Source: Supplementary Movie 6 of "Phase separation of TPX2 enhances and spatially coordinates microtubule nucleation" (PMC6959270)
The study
The authors use purified proteins and Xenopus laevis egg cytosol (a cell-free extract arrested in meiosis II) to ask how the protein TPX2 acts with tubulin in branching microtubule nucleation, in which new microtubules start from the sides of existing ones.

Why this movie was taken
It is part of a test of truncated versions of TPX2 over a range of concentrations. Top row: N-terminal fragment, amino acids 1-480, at 250, 1000 and 2500 nM. Bottom row: C-terminal fragment, amino acids 480-716, at 250, 500 and 1000 nM. Red: Cy5-tubulin (microtubules). Green: mCherry-EB1 (growing microtubule plus ends). TPX2 itself is not shown. The colour of the printed labels only marks the fragment. TIRF microscopy of extract in flow chambers at 18 °C, with vanadate to stop motor-driven gliding. The extract was probably depleted of its own TPX2, but this is not stated for this movie. Frames in such movies were 2 or 4 s apart; which applies here is not stated. No clock or scale bar is printed.

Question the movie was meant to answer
How do the number and arrangement of microtubules change over time with each fragment at each concentration?

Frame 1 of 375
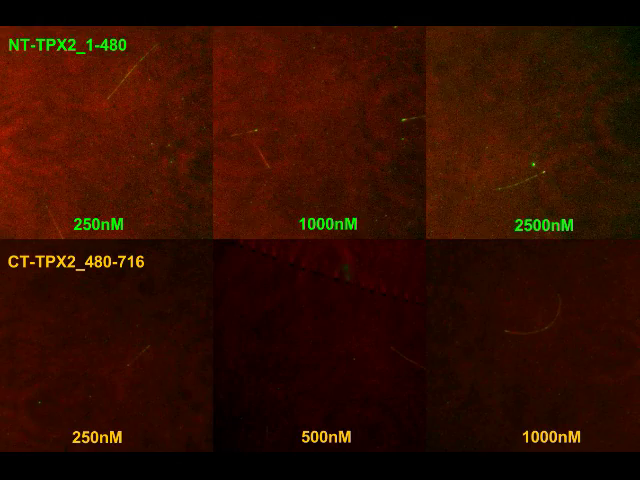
Each chamber holds egg cytosol rich in soluble tubulin, where new microtubules form rarely unless a nucleator is switched on. In branching nucleation, known from other work, TPX2 binds the side of an existing microtubule and, with augmin and the γ-tubulin ring complex (γ-TuRC), starts a daughter at a shallow angle with the same polarity. Each daughter can template more, so the number rises autocatalytically into a fan. In earlier studies the C-terminal half of TPX2 carried the γ-TuRC-activating motifs and sufficed for branching, while the N-terminal half, which binds Aurora A, was thought to raise efficiency. Splitting TPX2 at residue 480 tests what each half can do alone, and whether more protein makes up for a missing part.

At this point all six reactions are at a sparse baseline, with only about one to three separate microtubules per field and no clear branches or fans. EB1 marks the tips of several, most clearly with 1000 and 2500 nM N-terminal fragment, so those plus ends are probably polymerising. The single curved filament at 1000 nM C-terminal fragment is probably bent by its surface attachments. These microtubules probably arose spontaneously and could serve as mothers. Brightness differs between chambers, so counts and architecture are the safer comparison.

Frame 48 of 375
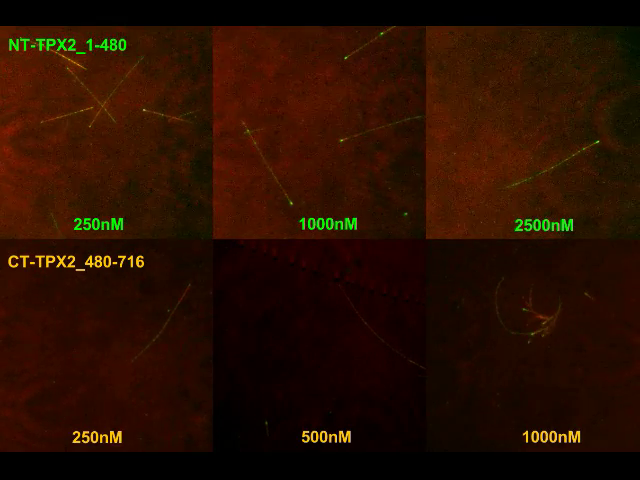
Branching nucleation has switched on in one reaction, 1000 nM C-terminal fragment. Its curved microtubule first only lengthened at its EB1-marked plus end. Around frame 29 the first side filament appeared on its older part. An L-shaped filament then came into focus already long by frame 34, so it probably grew just above the glass first. More EB1 spots followed, and by frame 48 several daughters form a small fan, broadly pointing the way the mother grows, as branching predicts. In other extract experiments, too, first branches favour the older lattice near the minus end, because TPX2 must be deposited before γ-TuRC acts (PMC6519983). The lag here fits that scheme, although neither protein is visible.

At 250 and 500 nM C-terminal fragment, the original microtubules mainly elongate without branching, so dose probably matters, though one field each is thin evidence. With N-terminal fragment, plus ends also advance steadily, so polymerisation is intact. The count rises most at 250 nM, but those microtubules cross at wide angles and some appear already long, which fits independent nucleation and landing on the glass better than branching.

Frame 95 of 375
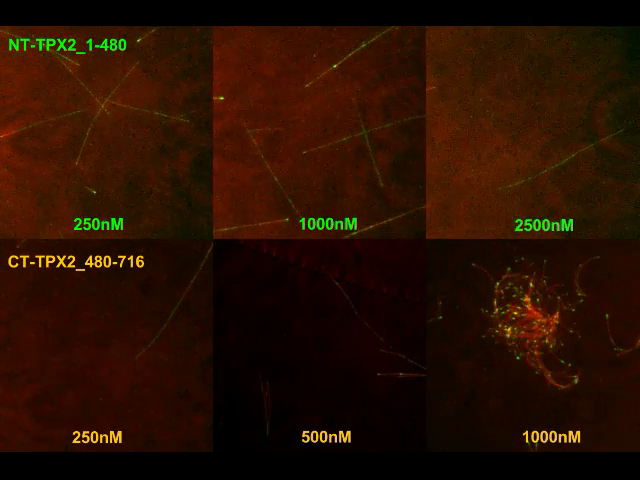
Branching at 1000 nM C-terminal fragment has become autocatalytic. EB1 spots rise from about ten or fewer to many dozens, doubling about every 13 frames, far more than steady addition along one mother would give, so daughters are probably serving as templates too. EB1 tips dominate the outer parts around a tubulin-rich core, as expected if older lattice lies inside and plus ends grow mainly outward. New spots also dot the curved mother, and a curved arm grows away from the core. Several separate microtubules nearby bend too, so curvature may reflect this condition rather than chance attachment of one filament.

At 500 nM, branching is probably beginning. Around frame 78 a new EB1-marked end starts near the rear of a short microtubule and climbs beside it in the same direction. Another plus end, first seen on the older part of the long microtubule around frame 66, peels off at a shallow angle by frame 95, and a close pair lies near the field edge. Bundling of independent filaments is not excluded. At 250 nM the microtubule only lengthens.

With N-terminal fragment, plus ends elongate and separate microtubules appear or enter the field, crossing at wide angles without fans. Even 2500 nM has not compensated for the missing C-terminal half.

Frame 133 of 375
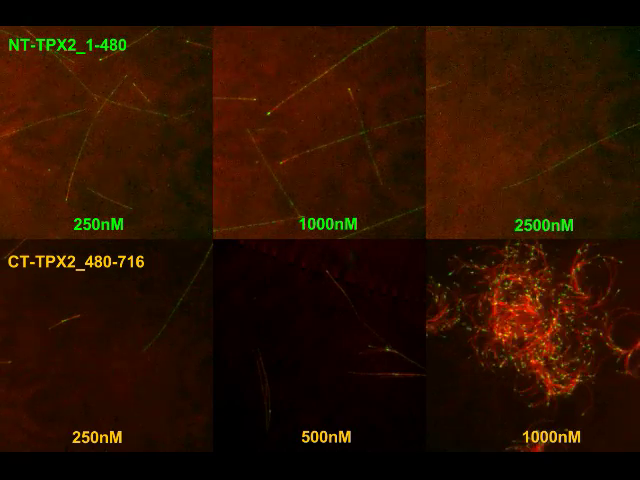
Branching at 1000 nM C-terminal fragment now spreads to neighbouring microtubules. Curved filaments that were nearly bare beside the main array gain side filaments and EB1 spots, and the one at the far left becomes a small fan. Several mothers being active argues that this dose makes lattice generally competent to branch. Meanwhile the main array roughly doubles its area and fills with tubulin. EB1 spots persist throughout it as well as at its rim, consistent with continued nucleation inside as well as outward growth. Many daughters bend; lattice binding or cross-linking by the fragment could cause this, but neither is visible.

At 500 nM, from about frame 118, EB1 spots gather where the first daughter leaves the long mother, and by frame 133 at least one more EB1-tipped filament splays from that site. Repeated growth from one place on the lattice favours branching over chance crossing. At 250 nM, a short microtubule appears around frame 114, far from the long one, so it is probably independent.

With N-terminal fragment, EB1-marked ends keep advancing and a few separate microtubules appear, but no fans form at any dose. Nucleation, rather than elongation, remains limiting.

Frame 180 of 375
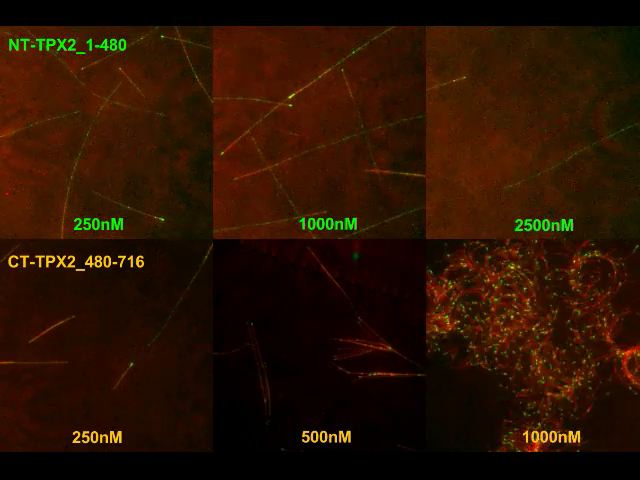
Branching is now clear at 500 nM C-terminal fragment: around frame 140 at least three daughters splay from one site on the long mother, and they have since lengthened, with EB1 at their tips. They leave at shallow angles and point the way the mother grows, so crossing alone is now an unlikely explanation. Lower dose therefore delays branching. At 250 nM, separate microtubules appear and elongate without fans.

At 1000 nM, neighbouring arrays merge into a wide network. Its EB1 spots stop multiplying from about frame 150 but stay numerous, while total lattice peaks at about the same time and the dense tubulin core fades. Older lattice may be depolymerising while nucleation and growth continue, although bleaching of long-illuminated tubulin or filaments leaving the TIRF layer could contribute. A fan at the right edge remains bright.

With N-terminal fragment, plus ends still advance and isolated microtubules appear. At 1000 nM, extra EB1 spots along one long microtubule suggest parallel filaments, either bundled or a rare branch, but no fan forms.

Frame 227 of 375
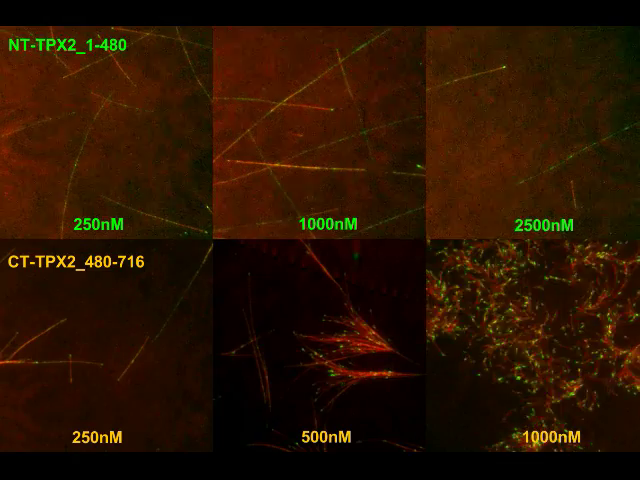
Branching at 500 nM C-terminal fragment is autocatalytic, later and slower than at 1000 nM. EB1-tipped ends have doubled about every 24 frames since around frame 130, against about 13 frames in the early burst at the higher dose. That steady doubling becomes conspicuous after about frame 196, when two dense fans form along neighbouring mothers, with tubulin-rich bases and plus ends leading the same way. At this dose the daughters stay fairly straight, so strong curvature seems to belong to 1000 nM.

Even 250 nM appears to be starting. By frame 227 filaments diverge at narrow angles near the field edge, and a second EB1-marked end runs along the long microtubule there in its own direction of growth. A short filament crossing it almost at right angles is probably independent.

At 1000 nM, the long curved bundles, including the bright edge fan, give way to short filaments with gaps between them. Lattice falls while the number of EB1 spots holds nearly steady, so the microtubules are shorter on average. Bleaching alone would not reorganise them this way; lattice is probably depolymerising, and so many growing ends may be depleting soluble tubulin.

N-terminal reactions gain only longer or isolated microtubules; the possible branch at 1000 nM produced no fan.

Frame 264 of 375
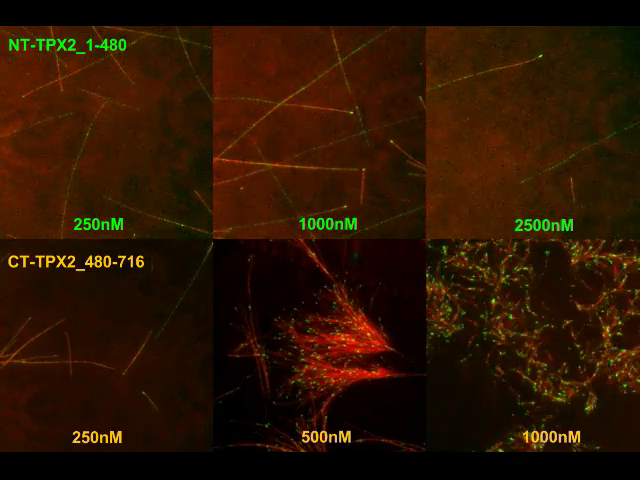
At 500 nM C-terminal fragment, branching has become the main source of new polymer. The two fans fill with dozens more EB1-marked ends and much more tubulin, while their leading edge advances only modestly, so added daughters outweigh lengthening of old ones. EB1 spots inside the fans suggest that daughters are being used as templates. Filaments also multiply along the long neighbouring mother and in an array at the field edge, so competence extends beyond the first sites.

At 1000 nM, the network thins into strands of short, EB1-tipped microtubules with wider gaps. Loss now probably exceeds growth, and cross-linking might gather the survivors.

At 250 nM, the EB1-marked end that ran along the long microtubule peels off at a shallow angle and lengthens in the mother's direction by frame 254, and a few more filaments join the narrowly diverging group. This makes weak branching likely, although parallel bundling is possible; an isolated microtubule appears elsewhere.

At 1000 nM N-terminal fragment, a new microtubule appears away from a long one and grows up to it, EB1 end first, so their near-right-angle contact is not a branch. A few filaments entering at the edge remain ambiguous. Other N-terminal microtubules mainly elongate.

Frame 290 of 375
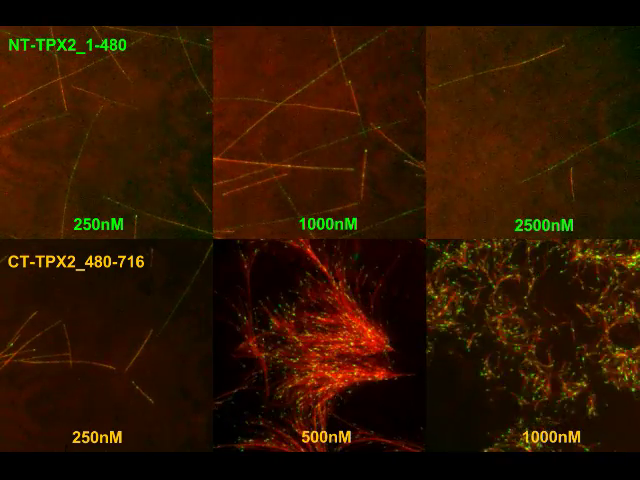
At 500 nM C-terminal fragment, branching keeps outpacing simple elongation, and the two fans are joining into one dense array. Their bases stay where they began while EB1-marked ends fill the gap between them, reach the long neighbouring mother and spread along the fan's flank. The strand toward the edge array also thickens with EB1-tipped filaments. Daughters probably keep serving as templates, and soluble tubulin is evidently not yet limiting here.

At 1000 nM, the network stays broken into curved clusters with many EB1 spots but shows no clear further thinning. Growth may now roughly balance loss, rather than loss continuing to dominate.

At 250 nM, the existing filaments mainly lengthen, with at most a few additions to the diverging group.

N-terminal fragment still permits polymerisation, as the plus end at 2500 nM advances steadily. At 1000 nM, a filament appears already long, suggesting landing on the glass, and one long microtubule pulls back slightly while the one it touched grows past, supporting their independence. No fan forms.

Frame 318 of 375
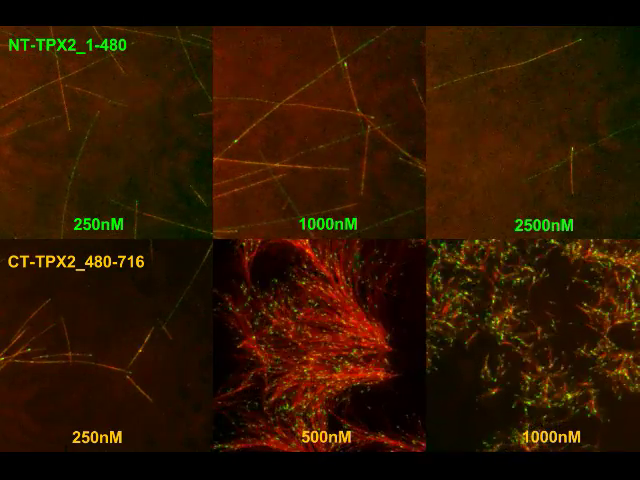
At 500 nM C-terminal fragment, branching has merged the two fans into one array, which now spreads past the neighbouring mother to the field edge. The EB1-marked ends fill the remaining gaps and the outer flank, so nucleation continues. The brightest lattice near the bases is dimming, and the thin mother end behind the lower fan gradually draws back. Old lattice there may be starting to turn over, as at 1000 nM earlier, although bleaching could explain the dimming.

At 1000 nM, polymer begins to recover. Lattice and EB1 spots both rise modestly within the surviving clusters, while the large gap stays mostly open. Growth now slightly exceeds loss, so any shortage of soluble tubulin was not permanent.

At 250 nM, the long microtubule grows into two others to make a Y, so that junction is contact rather than branching. On the side of one short arm, however, an EB1 spot appears around frame 318 where a filament begins to emerge, possibly a new daughter. The diverging group mainly lengthens.

With N-terminal fragment, EB1-marked ends keep advancing, including a short microtubule at 2500 nM that grows across its neighbour. Such crossings accumulate without fans, so elongation still does not produce branching.

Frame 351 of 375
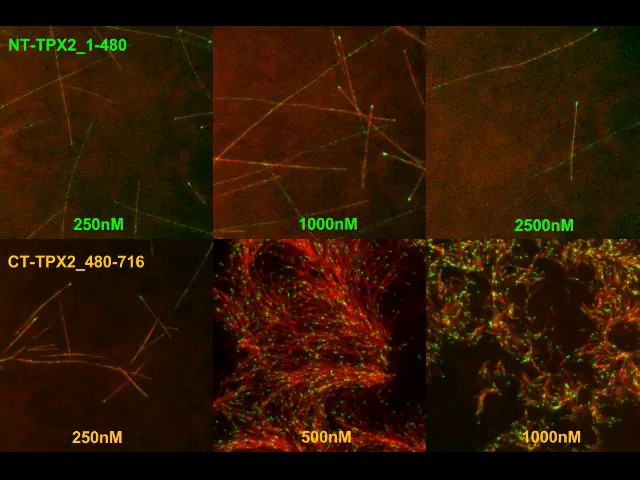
At 500 nM C-terminal fragment, the array shifts from filling in towards turnover. Its lattice signal drops by roughly a fifth and its tubulin-rich bundles dim into finer, more separable filaments, while EB1-marked ends still increase slightly, spread into the remaining gap between the merged fans and fringe the far flank. Nucleation and growth therefore probably continue as older lattice is lost, much as at 1000 nM earlier, although bleaching may add to the dimming.

At 1000 nM, regrowth gains strength: lattice rises by about a fifth, EB1 spots increase and the clusters thicken, although wide gaps remain. Growth clearly exceeds loss, mostly within the existing clusters.

At 250 nM, a side filament lengthens from a short microtubule at about 25°, EB1 end leading in its parent's direction, so branching is likely. Another short filament appears on a nearby microtubule. A longer one that appears across the Y around frame 338 is already long when first seen, so it probably landed.

With N-terminal fragment, plus ends grow through crossings and several enter at field edges; at 1000 nM some share an edge region but diverge too widely for a typical fan. At 2500 nM, the short microtubule lengthens at its EB1 end while its other end recedes, suggesting minus-end loss or slight sliding.

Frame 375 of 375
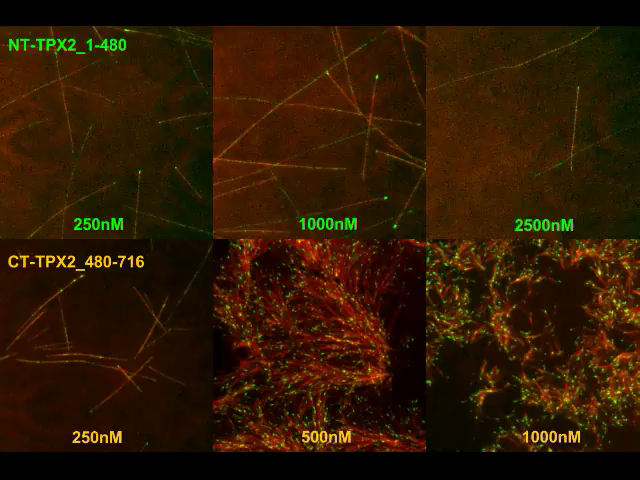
At 500 nM C-terminal fragment, polymer loss continues to outpace growth, though the decline is slowing. The array's lattice dims further and its bundles open into finer filaments with dark gaps, yet its bases hold their place and EB1 spots remain dense, so plus-end growth continues. Soluble tubulin may be limiting, although bleaching could add to the dimming. At 1000 nM, by contrast, the clusters keep regaining lattice and EB1 spots, and some short microtubules now sit inside the large gap, so growth still exceeds loss.

At 250 nM, more short EB1-tipped filaments splay from the microtubules near the Y from about frame 356, while the long microtubule's rear end draws away from the field edge, suggesting minus-end loss or sliding. Weak branching is probably spreading to new mothers, but no dense fan develops.

With N-terminal fragment, EB1-marked ends still elongate, and at 2500 nM the short microtubule keeps lengthening in front and receding behind. By the end, the C-terminal half has supported branching, earlier at higher dose, whereas the N-terminal half has produced no fan even at 2500 nM, within these single fields.

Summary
In branching nucleation, TPX2 on an existing microtubule helps γ-TuRC start daughters that can themselves become templates, so a slow start is followed by autocatalytic growth. All six reactions began with about one to three microtubules. At 1000 nM C-terminal fragment, daughters appeared around frame 29, formed a fan by frame 48 and then doubled in number about every 13 frames. Lattice peaked near frame 150; the network then broke into short, EB1-tipped microtubules, reached a minimum near frame 276 and regrew to the end. At 500 nM, probable branches at frames 78 to 95 became a clear fan by frame 140, doubled about every 24 frames, merged by frame 318 and then lost lattice. At 250 nM, separate microtubules elongated, a few narrow-angle daughters appeared from about frame 227, and more followed after frame 318. With N-terminal fragment, plus ends kept growing and isolated microtubules appeared, but no fan formed. Depending on the unstated interval, frame 375 is about 12 or 25 minutes after the first frame.

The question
The number and arrangement of microtubules depend on both fragment and dose. C-terminal fragment at 1000 nM gives early, curved, spreading arrays (frames 48 to 133); at 500 nM it gives later, slower, straighter fans (frames 140 to 318); at 250 nM it gives crossing microtubules with late, weak branching (frames 227 to 375). N-terminal fragment gives sparse, wide-angle crossings at every dose, with the fewest microtubules at 2500 nM (frames 318 and 375). The movie answers clearly for these fields, but only partly in general: there is one field per condition, dense arrays cannot be counted exactly, some filaments land or enter, and endogenous TPX2 depletion is unstated. In the paper's full-length TPX2 movie, the field without added TPX2 forms no fan, which fits depletion, and 50 to 100 nM full-length protein already gives fans. The C-terminal half therefore seems to need more protein, although lag and frame interval may differ between movies.

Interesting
Microtubules are strongly curved at 1000 nM C-terminal fragment, even the mother before branching (frame 1), but fairly straight at 500 nM. In a companion movie, chimeric C-terminal constructs also give arcs at their highest dose, so chance attachment is less likely; the fragment may bend or cross-link lattice. I am sure of the curvature, unsure of the cause. Test: purified stabilised microtubules with graded fragment, varying surface tethering.

At 1000 nM, lattice signal falls by about 40% between frames 150 and 276 while EB1 spots stay nearly constant, and then both rise. Microtubules become shorter rather than fewer growing, and the recovery argues against bleaching alone or permanent tubulin exhaustion. Competition for tubulin or faster turnover could explain the fall. I am fairly confident of the fall and rise, less so of the cause. Test: add tubulin at different times, measure free tubulin and follow single ends under reduced illumination.

Some isolated microtubules grow at one end while the other recedes (2500 nM N-terminal fragment, frames 318 to 375). At 500 nM the mothers' rear ends also draw back behind the fans (frames 227 to 342), yet the fan bases stay put. Minus ends of daughters may be capped, perhaps by γ-TuRC, while those of old mothers are not. This is tentative, because residual sliding is possible. Test: track lattice speckles and label γ-TuRC.

